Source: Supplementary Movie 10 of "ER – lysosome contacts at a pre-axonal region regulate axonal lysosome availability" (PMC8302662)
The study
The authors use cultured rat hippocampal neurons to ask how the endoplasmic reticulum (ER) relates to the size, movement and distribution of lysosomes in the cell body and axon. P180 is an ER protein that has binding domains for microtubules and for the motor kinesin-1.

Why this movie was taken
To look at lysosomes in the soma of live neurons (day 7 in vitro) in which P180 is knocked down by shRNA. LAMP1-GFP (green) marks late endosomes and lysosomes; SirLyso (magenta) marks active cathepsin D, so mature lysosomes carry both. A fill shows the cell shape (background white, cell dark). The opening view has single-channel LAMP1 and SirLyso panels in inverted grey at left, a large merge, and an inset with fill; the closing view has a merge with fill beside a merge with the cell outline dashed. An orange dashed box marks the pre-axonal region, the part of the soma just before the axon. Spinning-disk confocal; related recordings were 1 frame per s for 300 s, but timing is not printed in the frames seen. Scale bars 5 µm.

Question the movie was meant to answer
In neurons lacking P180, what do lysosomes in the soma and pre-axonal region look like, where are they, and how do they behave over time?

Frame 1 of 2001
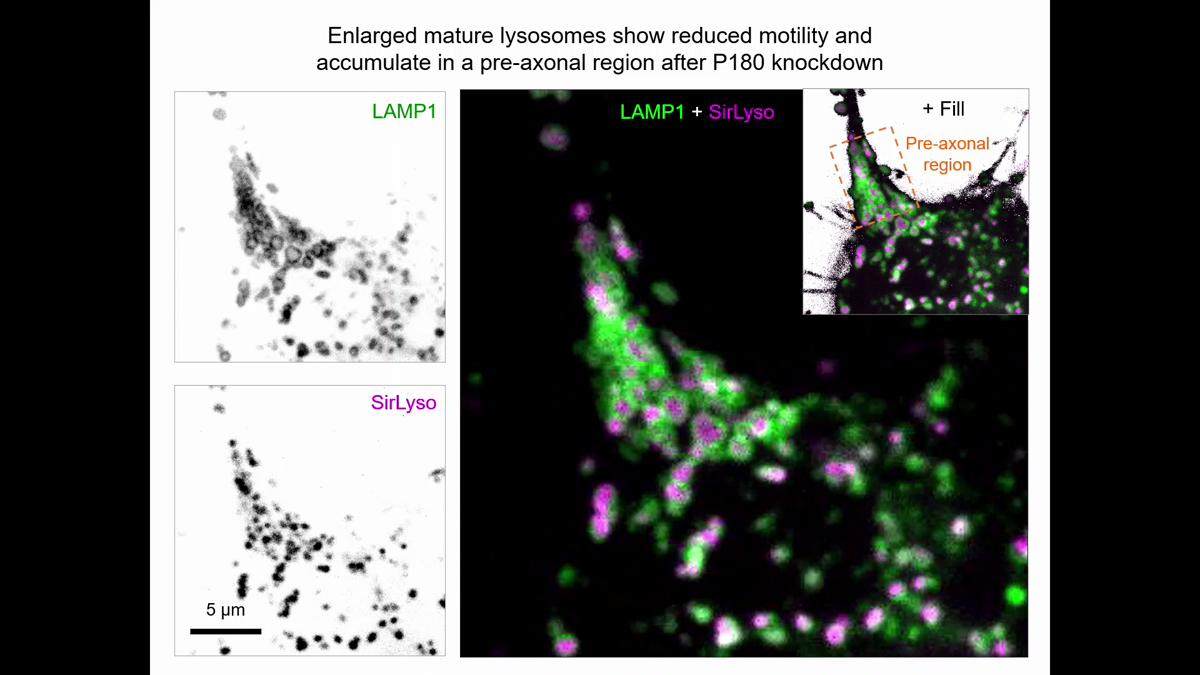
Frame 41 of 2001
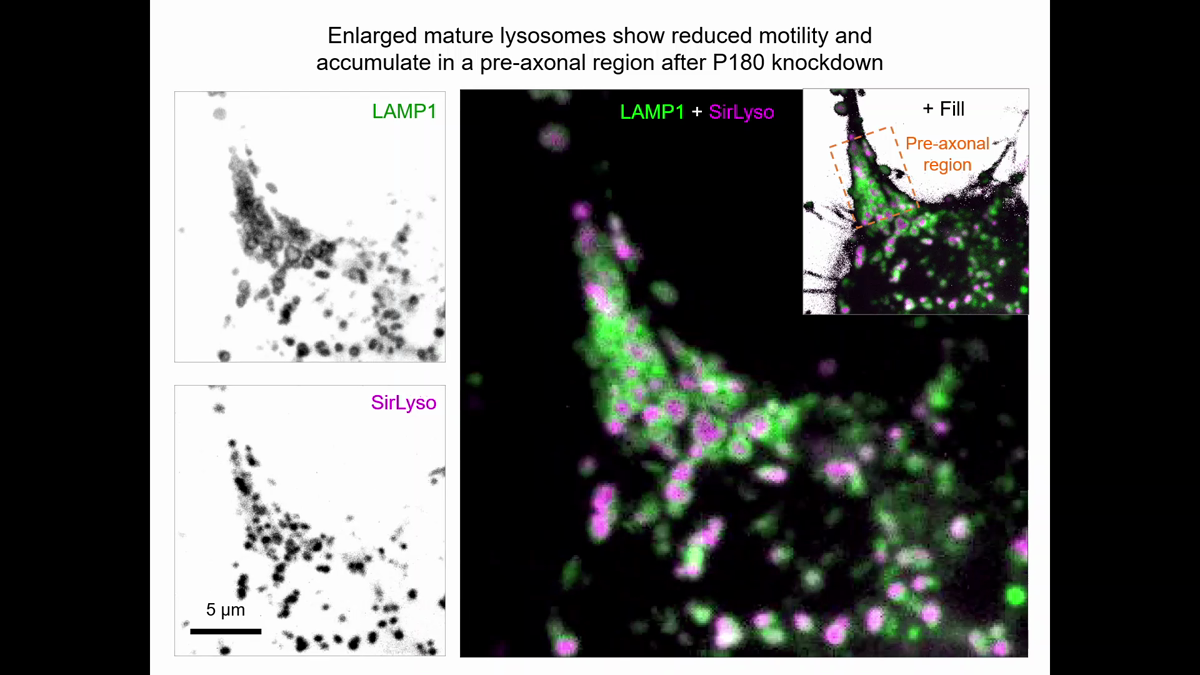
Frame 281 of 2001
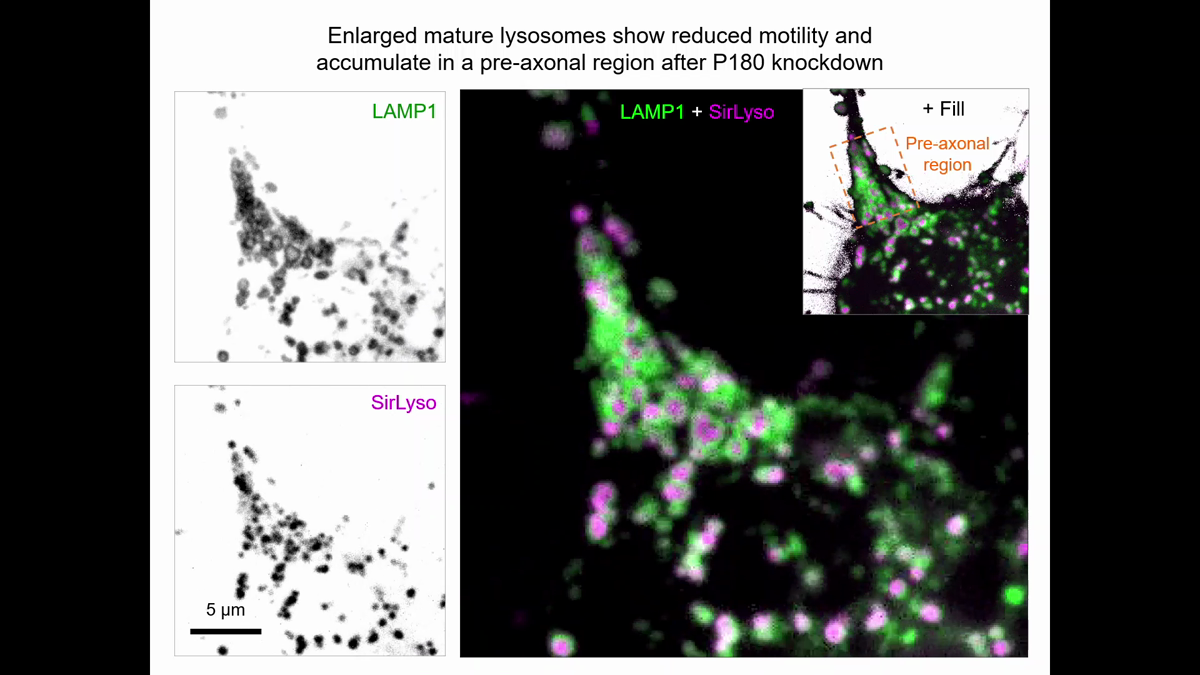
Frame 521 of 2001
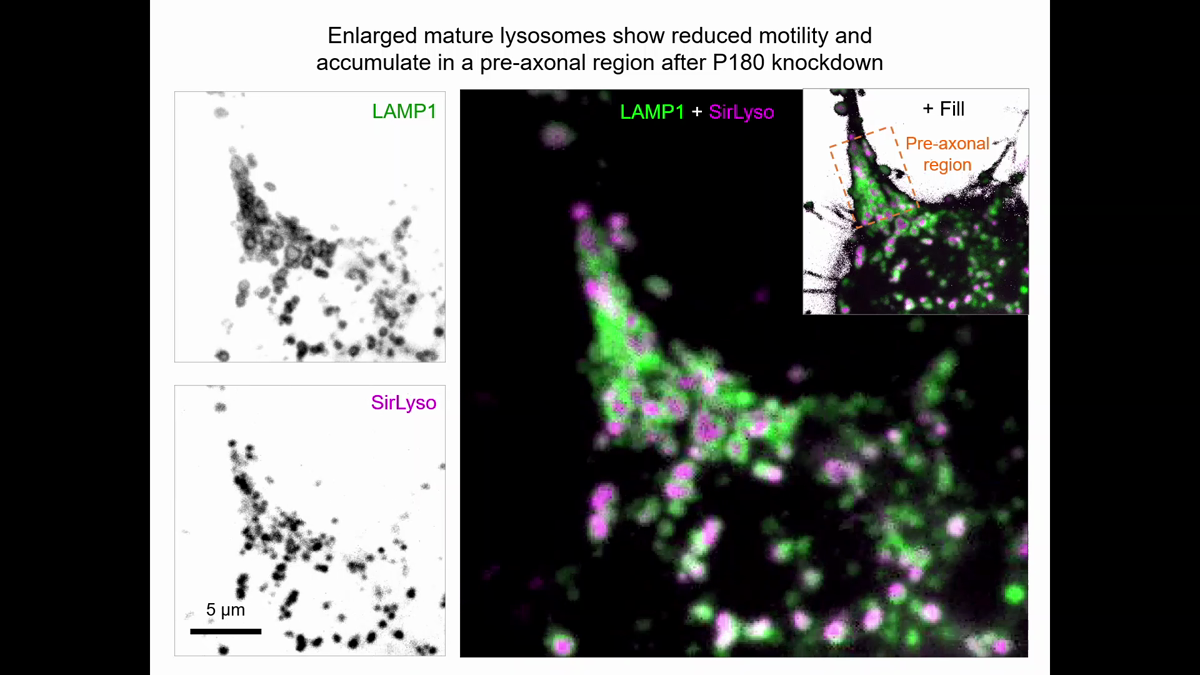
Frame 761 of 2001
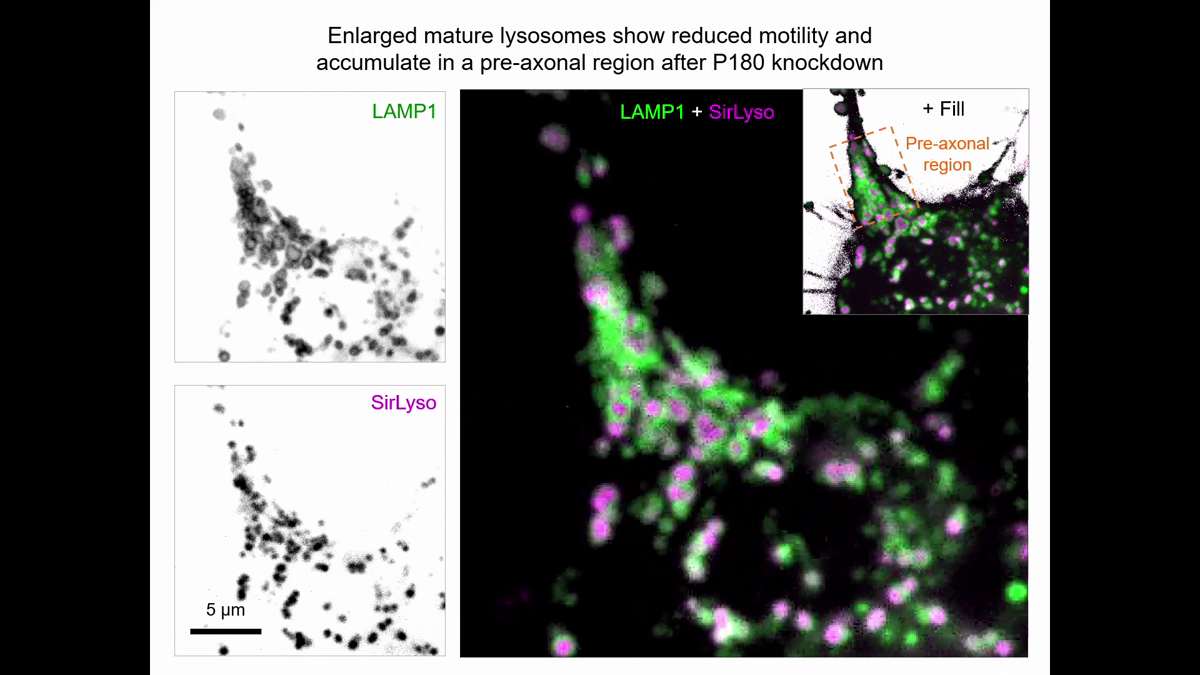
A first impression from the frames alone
A small mature lysosome parts from a larger one and only then runs into the axon. The frames show a waisted body (41), separation into a small axon-side lobe and a larger remainder (55-220), a pause beside the remainder, an advance (275) and a fast outward run in which the two channel signals are displaced along the axon (281). Inference: if this is fission, size reduction may allow axonal entry even when P180 is reduced, so P180 would not be strictly required for either step. Two touching lysosomes parting would look similar, and residual P180 is possible.

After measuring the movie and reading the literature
Small lysosome leaves a neighbour, then enters axon
In one neuron with reduced P180, one small lysosome parted from a larger neighbour, touched it again, parted again, and then ran into the axon, an example of behaviour the authors already report as rarer but not absent.

First, the limits. This is one event in one cell. The two tests that matter for the interpretation, a resolved membrane bridge and a control rate of axonal entries with and without a preceding parting, could not be run.

The event itself is real. At the axon-side tip of the cluster, a small LAMP1-GFP and SirLyso positive body is joined to a larger one at the start. A dark gap separates them by frame 49. It stays for tens of seconds, drifts outward from about frame 200 into the axon shaft, overlaps a dim stationary spot, then moves about 1.7 um between frames 277 and 281. Green leads red by 0.4 um at 281 and the colours coincide at 285. Channels were exposed in turn for 100-200 ms, so this is the mark of a fast object.

The first reader missed that the gap closes. In frames 77-121 the bodies touch again, with the valley back near half the peak, and part again at 125. A waist like that in frame 1 therefore also occurs when two separated bodies touch. The contents are weak evidence: red/green differs during re-contact (0.92-1.14 against 1.16-1.89) but the ranges overlap in frames 49-73 and the small body drifts later. Reversible contact (55%) and fission (45%) are not distinguishable here.

That shrinking permits entry is not supported: movement began about 50 s after the first parting and 26 s after the second, and doubled diameter left active transport unchanged in other cells. Whether P180 is required cannot be asked, since about 45% of the protein remains.

A moving-object kymograph that recovers this departure found no clear complete outward run in the second cell or in Movie 9, which instead shows several soma-ward tracks. So 1 of 3 knockdown cells scanned shows a departure, in line with the reported reduction. A similar body also came back to the neck from about frame 680.

The paper already covers the parts. Fig. 7a and Movie 11 show fission followed by translocation; Fig. 6 and Supplementary Fig. 6 plot reduced but non-zero entry and fission; its rule would count this splitting as fission. What is left is a single described example, with re-contact and delay, in a knockdown cell. The nearest independent lead, KIF1A, offers another motor, but that study finds cathepsin D-positive lysosomes restricted in mature axons, so it is only a possibility.

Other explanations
1) True homo-fission followed by translocation (about 45%). For: waist at 41, clear gap by 49, meets the authors' counting rule. Against: re-contact at 77-121; start not recorded.
2) Shrinking permits entry (about 10%). Test needed: the rate of entries with and without prior parting; not available, n=1. Against: outward movement starts about 50 s after the first parting and about 26 s after the second; the small lobe was already small at frame 1; active lysosome transport was unchanged at doubled diameter in other cells (PMC3908945). For: the paper's model.
3) P180 not strictly required. Test needed: a null cell. Not possible here, since about 45% of P180 remains.
4) Overlap at different depths during the contact episodes (about 20%, overlaps with the contact reading). No z-series.
5) Splice or display artefact (<3%). Continuous track; stationary neighbours do not jump.
6) Colour displacement as biological sorting (<3%). Channels coincide at 285.

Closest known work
Nearest: PMC8302662 (source, opened). Same: fission then axonal translocation (Fig. 7a/Movie 11), and residual fission and residual entry after P180 knockdown. Different: the coupled sequence is not singled out in a knockdown cell. What is left as new: one described example with re-contact and a delay.
PMC13734103 (opened, passages; later preprint): KIF1A depletion lowers LAMP1 and SiR-Lys signal at axonal tips in rat hippocampal neurons, a possible motor other than kinesin-1; cathepsin D-positive lysosomes are restricted at the AIS in mature neurons, which speaks against KIF1A as a ready explanation for this mature lysosome at day 7.
PMC3908945 (opened, passages): doubling lysosome diameter lowers diffusion, not active transport; other cells.
PMC3091875 (opened, passages): tubular endosome fission precedes endosome movement, HeLa cells.
PMC5412567 (abstract only): ER contacts promote endosomal tubule fission.

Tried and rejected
Measurements against earlier readings: the first gap is not permanent; the contents difference that I first used for two distinct bodies weakened when all frames were measured, with overlapping ranges at 49-73 and a drift of the small lobe from about 1.1 to 1.25, so I lowered that preference from 60% to 55%. Small-lobe summed LAMP1 fell from about 17600 to 13900 across the segments while red fell less (19400 to 17800), so contents are not constant, or neighbouring signal was included at first. Plain kymographs of cell 2 and Movie 9 were spoiled by overlay lines; replaced by median-subtracted ones, which do detect the known event in cell 1. The tracker lost the object after 277 and the run was re-measured by segmentation. Not run: control rate of entries preceded by parting, z-resolved bridge, identity of the returning body.

